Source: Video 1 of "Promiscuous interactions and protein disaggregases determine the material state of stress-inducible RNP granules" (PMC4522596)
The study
The authors ask what material state protein and RNA-protein assemblies have in living cells, mostly budding yeast, and how prion-like protein domains contribute. Here they test the chemical 1,6-hexanediol, an aliphatic alcohol known to perturb weak hydrophobic interactions, as a possible probe of such assemblies.

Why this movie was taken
Living yeast express the prion domain of Rnq1 fused to sfGFP (Rnq1PD-sfGFP, green). [PIN+] cells carry a background prion, a factor that promotes conversion of Rnq1 to an amyloid state; [pin−] cells lack it. Four panels, left to right: [PIN+] with 10% 1,6-hexanediol, [PIN+] control, [pin−] with 10% 1,6-hexanediol, [pin−] control. The hexanediol label is absent in the first frame and present in the last. All cells received 10 µg/ml digitonin to permeabilize them; controls received only medium otherwise. Fluorescence time-lapse, 15 frames, printed clock from 0.0 to 31.5 min. A scale bar is drawn in the first frame; its length is not given for the movie.

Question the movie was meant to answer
Does hexanediol change the distribution of Rnq1PD-sfGFP over time, and does any response depend on the prion background?

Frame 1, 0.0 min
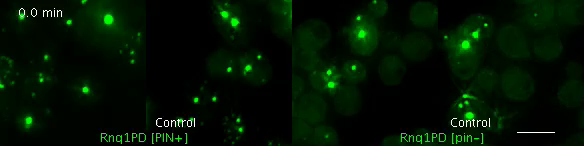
The Rnq1 prion domain is a disordered, glutamine- and asparagine-rich segment that can stay dispersed in the yeast cytoplasm or assemble. In [PIN+] cells, known from other work, inherited Rnq1 amyloid acts as a template for newly made protein, and the chaperone Hsp104 breaks the fibres into seeds that pass to daughters. [pin−] cells lack that template, so assembly there must start some other way, perhaps helped by high expression. Digitonin opens the plasma membrane so that hexanediol can enter. An assembly held by weak hydrophobic contacts should dissolve, while cross-β amyloid should resist.

Before hexanediol is marked as present, Rnq1PD-sfGFP is already assembled in both backgrounds. [PIN+] cells concentrate it in one or a few large foci or in clusters of small ones, with little signal left in most of the cytoplasm, as expected if templating depletes the soluble pool. Many [pin−] cells instead show only a faint, even haze, which could be dispersed reporter, autofluorescence or both. A minority hold bright foci, and one control cell also has a thin, curved strand running from a focus, which suggests fibrous, solid-like assembly. Foci alone do not reveal material state, so persistence or loss against the controls is the test.

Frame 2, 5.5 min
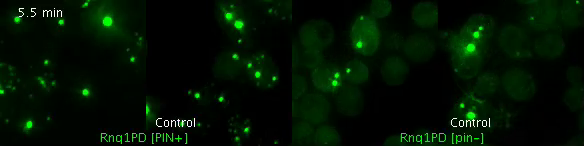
Rnq1PD-sfGFP stays assembled in both backgrounds, but in the [pin−] cells destined for treatment it is already leaving its foci. The large cell's main focus loses about half its bright area as it moves toward the opposite cell edge, its small companion dims, and foci in two neighbouring cells weaken; together these cells lose roughly 45% of their bright focal signal. [PIN+] foci and the large [pin−] control foci do not, so bleaching is unlikely. The hexanediol label is still absent. Perhaps the drug went in during this 5.5-minute gap, before the label, or the assemblies dimmed or drifted out of focus without it, so I cannot treat this as a clean baseline. Any gain in diffuse signal is slight.

In the [PIN+] control, foci change position relative to each other within one cell by more than the small shift of the whole field, and extra faint puncta become visible. These could be small assemblies drifting into focus or pieces released from larger ones; two time points cannot separate these. In the [pin−] control, the bright spot at the strand junction fades, but fine strands remain, though rearranged, which supports the fibrous reading.

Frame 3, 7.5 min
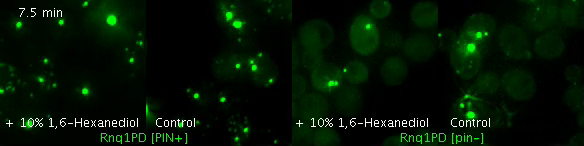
Hexanediol is now marked as present, and treated [pin−] cells continue to lose assembled Rnq1PD-sfGFP. Bright focal signal there falls by about another fifth in two minutes: the large cell, which held two foci, now shows a single, smaller one, and the focus of a small adjoining cell weakens at the cell boundary. The two foci of the neighbouring cell come to lie side by side with less change. Merging could explain the lost companion in the large cell, but not the lower signal overall. Its cytoplasm does not visibly brighten, so release into the soluble pool is inferred. Because the loss was under way before the label appeared, exposure may be longer than the two minutes it implies.

Treated [PIN+] cells keep Rnq1PD-sfGFP in large foci and small clusters, with no obvious gain in haze. That is what cross-β amyloid should do, since its hydrogen-bonded core does not depend on weak hydrophobic contacts. The [pin−] control keeps its bright foci, and the spot at the strand junction brightens again, so its earlier fading was probably movement.

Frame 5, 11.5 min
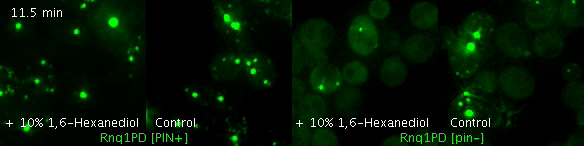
In the treated [pin−] cells, Rnq1PD-sfGFP assemblies lose more than half of their remaining bright signal in four minutes, which strengthens the case for dissolution. In the large cell, the single focus shrinks and dims stepwise while changing position, and the cytoplasm stays hazy. Its neighbour's two adjacent foci move apart and become smaller, and a small focus in the adjoining cell fades from view. Hexanediol is probably weakening hydrophobic contacts so that molecules return to the soluble pool, though loss of focus could contribute, and any gain in haze is slight.

Treated [PIN+] cells keep compact, bright foci and small clusters after at least four minutes of marked exposure. One focus shifts markedly and then nearly stops, without shrinking, so movement alone does not imply dissolution. The [pin−] control retains its large foci and strands. In its strand-free cells, a small satellite disappears beside a brighter focus, by merging or defocusing, so single losses need caution.

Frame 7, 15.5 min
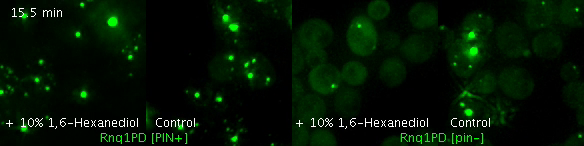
Dissolution in the treated [pin−] cells slows and becomes uneven: their bright Rnq1PD-sfGFP signal falls by about a third over these four minutes. The large cell's small focus moves toward the cell edge without clearly shrinking further. In the neighbouring cell, the two separated foci give way to one bright spot, which then shows a faint companion, and the bright signal in that cell more than halves. The pair could have come together, but that alone would not lower the total, so material has probably dissolved or left focus. Cytoplasmic haze does not visibly rise. Perhaps a sensitive fraction leaves early and the large cell retains a more resistant core.

Treated [PIN+] foci and clusters persist with little change in brightness, still consistent with amyloid resisting the drug. In the [pin−] control, the large foci persist, but the bright focus at the strand junction and a small spot below it disappear, leaving the bent strands. Assemblies therefore leave view without hexanediol too, by moving or remodelling, and the strands outlast a focus they seemed joined to.

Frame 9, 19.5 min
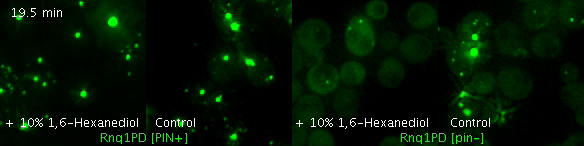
Treated [pin−] cells lose most of the assembled Rnq1PD-sfGFP they still held, leaving about 5% of the bright focal signal seen at the start. The neighbouring cell's bright focus gives way within two minutes to a much weaker speck, which stays weak while changing position. The large cell's main focus shrinks more gradually, beside a second faint punctum, so any resistant core there is still eroding. Hexanediol is probably still stripping molecules from these assemblies, although haze does not clearly rise.

Treated [PIN+] foci and the large foci of the strand-free [pin−] control cells persist, which makes general bleaching an unlikely cause. The large focus in the strand-bearing control cell, however, dims by about a quarter without blurring, so a [pin−] focus can weaken without the drug. Meanwhile the strands in that area brighten. Material might be moving between them, or different planes may be coming into focus.

In one [PIN+] control cell, three foci line up and become a single elongated mass within two minutes, which then shortens from about 2.5 to 1.6 times as long as wide. They may be clumping and compacting, or merely overlapping in view.

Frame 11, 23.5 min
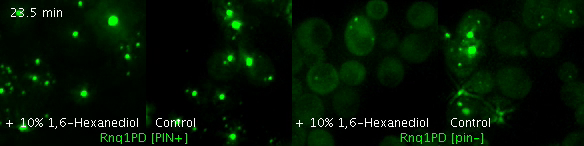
Hexanediol's effect on treated [pin−] cells now looks slow or near a plateau: Rnq1PD-sfGFP remains in a few weak specks. The neighbouring cell's speck dims further by mid-interval and then stays faint as it moves. The large cell's two foci draw closer together, and the main one does not clearly shrink, so some material probably still resists the drug. Haze does not visibly rise.

Treated [PIN+] foci and clusters persist, still as expected of amyloid. In the [PIN+] control, the elongated mass compacts to about 1.3 times as long as wide, most of the change coming in the first two minutes. Compaction over minutes fits packing of solid or viscous clumps, though rotation or slow fusion would look the same.

The [pin−] control keeps its strands, and small puncta roam. The large foci of its strand-free cells persist, while the focus in the strand-bearing cell loses another fifth or so of its signal. A bright focus reappears beside the strand-free cells, where one was in view before, probably by drifting back into focus; this again cautions against reading single losses as dissolution.

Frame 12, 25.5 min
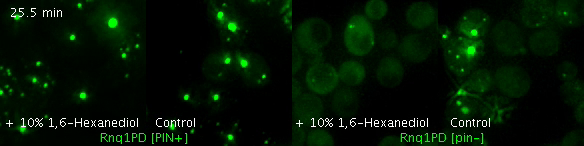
Rnq1PD-sfGFP assemblies change little in amount over these two minutes, while their positions keep shifting. In the treated [pin−] cells, only weak specks remain: the large cell's upper foci now sit close together near the cell edge, and the neighbouring cell holds barely visible puncta. Cytoplasmic haze does not clearly rise, so this fits a slow, nearly finished loss better than a new burst of dissolution.

Treated [PIN+] foci and clusters stay bright 18 minutes after hexanediol was first marked, further support for an amyloid-like core that does not rely on weak hydrophobic contacts.

In one [PIN+] control cell, the small satellite beside a large focus is gone, and a fainter punctum appears farther away. The satellite probably separated and drifted partly out of focus, though it could have merged while another came into view. In the [pin−] control, the strand-free cells keep their large foci, while the focus beside the strands fades slightly more. The strands persist, but the bright centre where several meet becomes weaker, so fibrous assemblies also rearrange, or shift in focus, without the drug.

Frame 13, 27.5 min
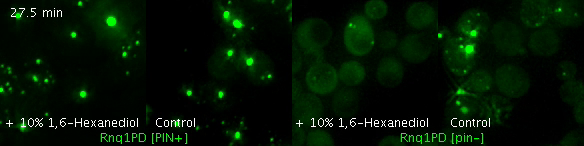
Rnq1PD-sfGFP assemblies barely change in amount over these two minutes, so the response to hexanediol looks close to its endpoint. In the treated [pin−] cells, the large cell keeps its small focus near the edge and a faint punctum on the far side, while the neighbouring cell still holds only dim specks. Cytoplasmic haze stays level. A small resistant fraction may remain, or loss may now be too slow to see.

Treated [PIN+] foci and clusters stay compact and bright, still as expected of amyloid.

In the [PIN+] control, assemblies shift within cells beyond the drift of the whole field. One large focus moves relative to its neighbours, and a distant faint punctum in its cell is lost as faint material appears beside the focus, perhaps the same punctum drawing near. In another cell, a dim satellite swings around a brighter focus without merging, so proximity does not guarantee fusion. The [pin−] control retains its strands and the large foci of its strand-free cells, while the focus beside the strands continues its slow fading.

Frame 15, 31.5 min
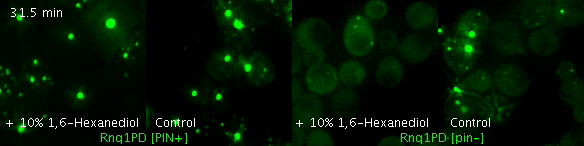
By about 24 minutes after hexanediol was first marked, the two prion backgrounds have clearly diverged. Treated [PIN+] cells keep bright, compact Rnq1PD-sfGFP foci and most small clusters, whereas the followed [pin−] cells retain only remnants, a few percent of their starting bright signal. In the large [pin−] cell, the two close foci separate without fusing, one ending at the cell edge, and the far punctum persists. The neighbouring cell's specks are now barely distinguishable from its haze. Weak hydrophobic contacts therefore probably help hold the [pin−] assemblies together, while templated [PIN+] assemblies have a sturdier, amyloid-like core. Survival of the drug does not itself prove amyloid, and few treated [pin−] foci were available to follow.

The [pin−] control keeps its curved strands and the large foci of its strand-free cells, although a satellite leaves one for the opposite cell edge. The focus beside the strands dims further, to about a third of its starting signal, so not every [pin−] focus is stable without the drug. In the [PIN+] control, a bright satellite pair gives way to several faint puncta, by dispersal or defocusing, so small losses also occur without the drug.

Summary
Rnq1's prion domain can stay dispersed or assemble. Known from other work, [PIN+] amyloid templates newly made protein; [pin−] cells lack that template. At 0.0 min, Rnq1PD-sfGFP was concentrated in foci in [PIN+] cells, while most [pin−] cells showed only haze and a minority held bright foci.

Hexanediol was first marked at 7.5 min, but treated [pin−] foci had already lost about 45% of their bright signal by 5.5 min. The drug may have been added during that first long gap; the label does not settle it. About a fifth of the starting signal was left by 11.5 min and about 5% by 19.5 min, with little change after that. A matching rise in haze was not clear: the large cell's cytoplasm stayed level, and small gains in an adjoining cell were hard to separate from those in cells without foci. Treated [PIN+] foci stayed bright and compact to 31.5 min. Weak hydrophobic contacts probably help hold the [pin−] assemblies together, whereas an amyloid core would resist. Most large control foci persisted while moving, but one [pin−] control focus, beside curved strands, slowly faded to about a third.

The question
Hexanediol treatment goes with loss of Rnq1PD-sfGFP foci in [pin−] cells but not visibly in [PIN+] cells, so the response does depend on prion background here. The frames at 0.0, 7.5, 11.5 and 19.5 min show this best: treated [pin−] foci fall to remnants, while treated [PIN+] foci and the foci of the strand-free [pin−] control cells persist.

The qualitative answer is clear, but the evidence is partial on timing and mechanism. The moment of addition is uncertain, few treated [pin−] foci could be followed, drift out of focus mimics loss, the brightest foci are saturated, and release into the cytoplasm was not shown. Survival does not prove amyloid, nor does dissolution prove a liquid state. In other work, 5% hexanediol for 10 minutes also altered the yeast cytoskeleton and induced Hsp104 foci (PMC10376917), so indirect effects are possible.

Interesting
1. In the strand-bearing [pin−] control cell, the large focus held until about 13.5 min, then lost two-thirds of its signal without blurring, while strands in the same area brightened up to about 19.5 min. Material might pass from focus to fibres, suggesting prion-independent solid assembly. I am confident of the strands and the fading but not of transfer, since a change of focal plane could explain both. Z-stacks, photoconversion of the focus, amyloid dyes and hexanediol on strand-bearing cells would test this.

2. In the [PIN+] control, three foci became an elongated mass by 17.5 min, which became nearly round by 27.5 min. Compaction over minutes seems likelier for amyloid clumps than for a fluid drop, but overlap or rotation is possible; confidence is low. Fast 3D imaging and half-focus photobleaching would help.

3. Treated [pin−] cells keep small mobile specks, some near the cell edge. These may be a hardened fraction within otherwise sensitive assemblies. In a companion movie, [pin−] cells after one hour in hexanediol start mostly hazy, and puncta return over tens of minutes after washout, so the haze can include protein able to reassemble. Confidence is moderate that specks remain, low about their nature. Following the same specks through longer treatment and washout, with varied dose and assembly age, could distinguish a resistant core from incomplete exposure.

